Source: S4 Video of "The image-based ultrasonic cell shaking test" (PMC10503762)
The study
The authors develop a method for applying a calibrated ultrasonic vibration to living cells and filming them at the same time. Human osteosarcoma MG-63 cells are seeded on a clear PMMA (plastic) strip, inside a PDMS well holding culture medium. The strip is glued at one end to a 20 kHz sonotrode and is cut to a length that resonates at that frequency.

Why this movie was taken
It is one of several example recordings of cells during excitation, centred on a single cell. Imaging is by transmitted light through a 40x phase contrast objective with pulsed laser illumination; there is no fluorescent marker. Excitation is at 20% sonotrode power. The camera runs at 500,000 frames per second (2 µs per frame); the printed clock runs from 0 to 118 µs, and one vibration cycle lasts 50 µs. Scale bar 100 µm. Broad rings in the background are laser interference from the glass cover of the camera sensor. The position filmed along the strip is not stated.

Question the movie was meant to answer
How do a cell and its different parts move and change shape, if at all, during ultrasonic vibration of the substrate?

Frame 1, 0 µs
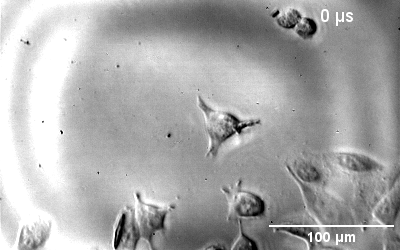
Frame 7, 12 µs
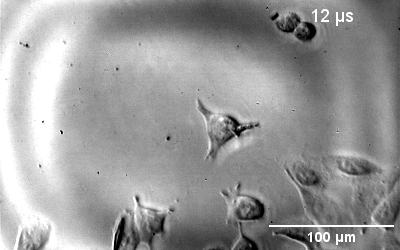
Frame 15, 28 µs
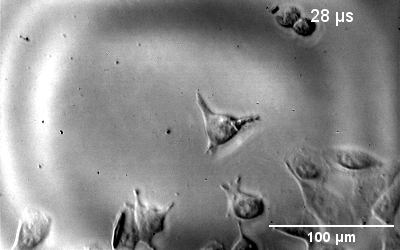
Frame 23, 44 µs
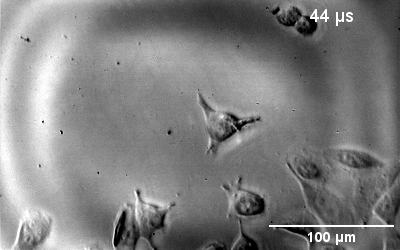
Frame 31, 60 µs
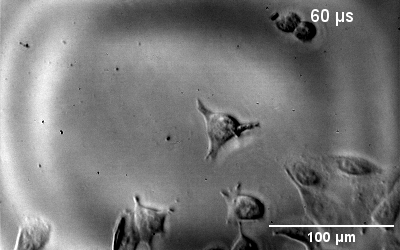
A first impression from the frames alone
The rounded pair follows the plastic better than partly spread cells. Frames: the rounded pair covers about 4-5 µm per stroke and turns within 2-3 µs of the plastic, while the partly spread bodies move less and lag by 7-10 µs. Established knowledge: tall, weakly attached objects should feel slower medium and lag most, and mitotic cells have stiff cortices. Inference: cortex stiffness, contact area or cell-cycle state may set the vibration response more than height does. If so, lag could be a label-free readout of cell state. The sample is one pair, with height not measured.

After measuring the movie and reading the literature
A touching round cell pair follows vibrating plastic
On plastic shaking 20,000 times a second, one pair of touching round cells moves almost with the plastic while three nearby compact cell bodies move half to two-thirds as far and late, but lone round cells in other movies follow poorly, so roundness is not what makes a cell follow.

The cause is untested: nothing here measures height, footprint, adhesion, cell-cycle stage or viability, and the key claim rests on two pairs.

The observation itself is real. Plastic marks move 4.0 px either side of centre (6.4 µm stroke) while sensor dust reads zero. The rounded pair moves 0.90-0.93 as far and 2.3-2.5 µs late, in both cycles. Three compact bodies in the same field move 0.49-0.66 as far, 7.6-8.9 µs late. Synthetic lags are recovered exactly, and S1 tracking resembles the authors' Fig 18. The reader's 4-5 µm stroke should be about 6 µm.

The comparison was too narrow. Three of three spread or edge cells in S4 follow as well as the pair or better. The pair is ordinary; the compact single bodies are poorly coupled.

Other movies separate roundness from being a touching pair. The S1 doublet also follows (0.96, 2.1 µs), beside a single body lagging 7.2 µs, so 2 of 2 pairs follow. Five of five lone round or compact cells do not: three in S5 (0.70, 0.22, 0.18), one in S7 (0.44) and one in S3 (0.33, against a neighbouring cell), with lags of 5-11 µs. A round body attached to a spread S5 cell follows (1.01, 2.0 µs). Roundness alone therefore does not bring good following.

The best guess, about even odds, is mechanical coupling: firm or broad attachment, or attachment through a neighbour. It is imperfect. Two contacted S4 bodies lag 7.6 and 8.6 µs, while a lone S1 cell and a S7 cell without obvious neighbours lag only 1.2 and 0.9 µs. An attached fringe is visible round the S1 doublet but not round the S4 pair. One interior patch of the right-hand cell read 4.7 µs with a poor reference, so internal shear is possible. Division-linked stiffness and dying cells are not excluded.

The authors report that a clustered cell follows and a single body lags, blaming mass and missing neighbours (Figs 17-18), and caption S4 for its single deforming cell. Neither pair is discussed in text, figures opened (9, 10, 17, 18, 19) or reviewer response. The proposed label-free readout exists in kind: vibration phase shift was followed through the cell cycle on resonant pedestals, and was larger, not smaller, in mitotic cells (PMC7393350). What is left as new is the contrast between two touching pairs and five lone cells, mostly across different movies.

Verdict: pattern confirmed; the reader's interpretation not supported; a modest new case of a known effect.

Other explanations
1. Cell-cell contact as sole cause (the paper's second factor), about 20%. For: S4 pair, S1 doublet, S7 touching group (1.01, 1.9 µs) and the S5 ball on a cell all follow. Against: four counter-examples listed under best_explanation (two contacted bodies lag, two lone cells follow).
2. Stiff mitotic or post-mitotic cortex (the reader's idea), about 15%. For: both pairs are two-lobed, as in late division; mitotic cortical stiffening is published (PMC7393350). Against: no marker; 5 of 5 lone round or compact cells follow poorly (their cycle stage is unknown too); the same paper finds a LARGER vibration phase shift in mitotic cells (0.75 vs 0.56 degrees).
3. Dying or otherwise stiffened cells, about 8%, untested: no viability marker.
4. The tracked contour lies near the base, so the top could lag unseen, about 5%. For: texture in the right cell changes over the cycle, and its interior reads 4.7 µs with one reference. Against: edges, halo and left interior all 1.2-3.4 µs.
5. Measurement artefact, under 2%: dust reads zero, synthetic lags recovered, cycles agree.

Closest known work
PMC10503762 (source, opened in full) is nearest: clustered cell follows, single body lags. Left as new: lag values for a touching compact pair (2 of 2) against lone round or compact cells (5 of 5 poor).
PMC7393350 (opened at passages): adherent HT-29/MCF-7 cells on vibrating pedestal sensors across the cell cycle; vibration-induced phase shift as a label-free readout already in print, with mitotic phase shift larger through partial detachment. Differs: vertical motion, other cells, no touching pair.
PMC6481704 (opened at passages): loss tangent of adherent cells from phase, amplitude and frequency; same principle, no rounding comparison.
PMC8131594 (opened at passages): rounded HeLa cells at 1-40 kHz, loss modulus exceeds storage only above 40 kHz; fits a stiff pair and equally a stiff ball on a weak base; no substrate following.
PMC4949487, PMC4571092: seen in search results only; adhesion in division, not vibration.

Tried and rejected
Dense lag map of S4 stopped at the time limit and covers only the upper half. First S5/S7/S3 tracking script returned nothing, replaced by checks. Several S1 and S3 spots were fixed sensor dust; S3 has no independent plastic reference, so its ball is compared with a neighbouring cell. S5 cell-bridge (0.56, 4.3 µs) and S7 debris near the scratch (0.12, 14.4 µs) lag but are not rounded cells. Height from diffraction fringes not attempted: illumination differs between movies. Folders other2 and other6 were present but not opened by me and not used.

